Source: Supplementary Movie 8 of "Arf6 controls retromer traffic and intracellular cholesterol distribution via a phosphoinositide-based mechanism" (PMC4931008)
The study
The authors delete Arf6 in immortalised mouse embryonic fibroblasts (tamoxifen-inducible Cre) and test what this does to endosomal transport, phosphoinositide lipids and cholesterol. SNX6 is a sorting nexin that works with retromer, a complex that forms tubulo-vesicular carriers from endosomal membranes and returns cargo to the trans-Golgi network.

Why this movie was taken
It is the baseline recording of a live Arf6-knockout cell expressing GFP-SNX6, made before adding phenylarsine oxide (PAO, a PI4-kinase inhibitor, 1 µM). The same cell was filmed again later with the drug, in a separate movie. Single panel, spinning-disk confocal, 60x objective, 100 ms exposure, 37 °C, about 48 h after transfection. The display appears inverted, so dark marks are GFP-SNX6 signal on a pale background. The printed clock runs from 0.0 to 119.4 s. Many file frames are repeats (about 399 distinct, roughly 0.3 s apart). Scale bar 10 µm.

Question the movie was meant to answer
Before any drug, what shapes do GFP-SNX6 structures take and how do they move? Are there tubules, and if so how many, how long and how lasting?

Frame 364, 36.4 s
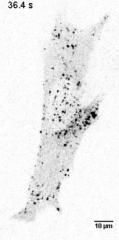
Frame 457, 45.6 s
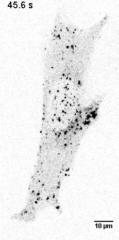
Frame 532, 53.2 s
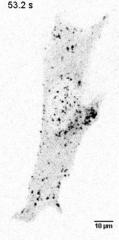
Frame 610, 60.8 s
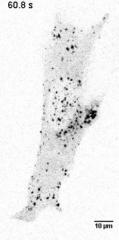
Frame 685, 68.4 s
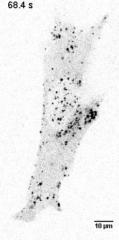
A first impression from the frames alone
One endosome site makes tails again and again, in much the same direction. Seen: tails extend toward the nuclear side from this small endosome group at about 33–34 s, 38–44 s, 68–77 s and 95–108 s. Most shorten, retract or bead; only the last visibly breaks off. Many other bright endosomes make no convincing tubule in 119 s. Inference: tubulation may be concentrated at a lasting domain beside a fixed track, with repeated attempts and few successes, rather than occurring at random among endosomes. Whether the same individual endosome makes every tail is uncertain, because the pair rearranges.

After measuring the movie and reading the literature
Neighbouring endosomes repeatedly send tails the same way
In one mouse cell lacking Arf6, two neighbouring endosomes pushed out six thin tails over two minutes (four from one, two from the other), all within about 25 degrees of one direction, and one of the six clearly broke off and moved away; whether this site is special is not shown.

What is missing comes first. Whether this site makes more tails than chance was not established: blind, crowding-matched scoring was not achieved, and no track, motor or scission protein was imaged. What follows is one site in one cell.

GFP-SNX6 marks endosomes and the thin tubules drawn from them. The first reader noted that a small endosome group in an untreated Arf6 knockout cell made tails repeatedly in one direction. Tracking at 0.2 s steps confirms it. Two bright bodies sit about 2.5 µm apart. The right one stays within about 1 px throughout and extends at about 31-34, 38-48, 81-94 and 94-108 s, peaking at 5.0, 4.5, 3.2 and 5.3 µm. The left one makes two shorter tails, at 10-13 s (missed by the reader) and 68-78 s. All six lie within about 25°, mean 74°, on the nuclear side and near the cell's long axis. One of six clearly breaks, at about 108 s, and its piece leaves at about 1.3 µm/s. Drift and duplicate frames are excluded.

Several measurements narrow the interpretation. The tails come from two endosomes, not one. The right body often keeps a stub, so some repeats may be one tail changing length. The 33 s tail meets an arriving free tubule. The detector also flags short extensions at 331° and 357°, which I attribute to adjacent spots. By automatic count 8 of 89 interior bodies have three or more candidates, so this one is not unique; 60 have none. By eye, unblinded, most of those candidates are neighbours, crowding or rim, and only about five look like real tails elsewhere. None of four other movies gives a clear repeat; one crowded DMSO knockout group is possible. The automatic rate was highest in wild type and unchanged by PAO, so it is not a usable comparison.

The most economical explanation is SNX-BAR exit regions drawn repeatedly along the local microtubule direction, with scission late or failing. The seen part is the repeated, aligned extension; cause and mechanism are inferred. SNX5/6 bind dynactin (PMC2714578), and tubule collapse versus fission has been scored in fibroblasts (PMC5412567). The source paper reports longer tubules lasting about 24 s in knockout cells, consistent with fission defects. In the text and Figs 3 and 6 that I read it does not follow individual endosomes; supplement pages were not viewed.

This is a real example of known behaviour. What is left as new is a description: six aligned tails from two neighbouring endosomes.

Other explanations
1. One continuous tail that lengthens and shortens on the right body rather than separate tubules (about 40% for 31-108 s; overlaps with the best reading). For: 92% of samples at 24-110 s exceed 2.4 µm, though these samples include rays toward adjacent spots, so this is weak. Against: shortening near 35-37 s and a separate round bead at 58-80 s.
2. General geometry and visibility: any endosome in this narrow arm may send tails along the cell axis, and this pair lies in clear cytoplasm (about 35% as the main reason for apparent concentration). For: perinuclear endosomes cannot be scored; tails are close to the axis; 8 of 89 bodies reach three candidates. Against: the other bright upper-cell group at (36,58) gave no clear isolated tail by eye.
3. Fusion or contact with passing tubules (about 15% overall; true in part at 33 s). Against: no incoming object seen before the tails at 10-13, 68-78 and 103-108 s.
4. Chance overlap of small neighbouring vesicles (about 10%). For: satellites 2-4 px away, and the stub at 81-94 s follows return of the bead to the body. Against: thin continuous signal growing over 1-2 s at 33 and 104 s; a rod-shaped piece leaving.
5. Drift, repeated frames or codec (under 2%): checks.

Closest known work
Nearest: PMC5412567 (opened, passages; Allison 2017): GFP-SNX1 tubules in live human fibroblasts; spastin loss lengthens tubule duration; each tubule's fate scored as fission near the base, fission elsewhere, or collapse into the endosome. Same: extend-then-collapse and late fission. Differs: SNX1 and spastin. Left as new: six co-aligned SNX6 tails from two neighbouring endosomes in one Arf6 KO cell; the passages read do not score repeats per endosome, but the full paper was not read.
PMC4931008 (source, opened): same cells and probe; number, length, persistence and perinuclear movement, not recurrence per endosome in what I read.
PMC2714578 (opened; Wassmer 2009): SNX5/6 bind p150glued; GFP-SNX6 structures move toward the TGN with fission and fusion; SNX-BARs define a tubular subdomain. Differs: no repeat-site analysis in passages read.
PMC7156633 (opened): tubulations that fail to detach when kinesin-1 or microtubules are lost. Differs: dendritic cells, WGA label.
PMC9274145 (opened, only one methods passage matched; abstract): actin at the bud neck defines the fission site; extended actin stalls buds.
PMC4071412 (opened, review): motors and actin deform and help cut endosomal membranes.
From memory only, not found by search: long-lived actin-stabilised recycling tubule domains (Puthenveedu 2010). A lead, not a test.

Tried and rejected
Automatic ray-based tail detection as an unbiased rate: it finds known tails at 33, 40 and 106 s, but static neighbours, rims and crowding dominate. It gives 0.39 per endosome-minute before and after PAO and 1.28 in WT, the opposite of the paper's WT/KO counts, so it was not used for rates. It merges 30-68 s into one episode at this site and misses most of the 94-105 s tail. Binomial concentration (6 of 10-20 tails on 2 of 89 bodies, p below 1e-5) was not relied on: the total is by eye, visibility differs across the cell, the site was preselected. Tests the claim needs and lacks: blind per-endosome scoring in many WT and KO cells, crowding-matched; microtubule, dynein and WASH co-imaging. These cannot be run on this file. The note that many frames are repeats was not seen in kept frames (superimposed clock digits in other movies, a check, suggest blending).

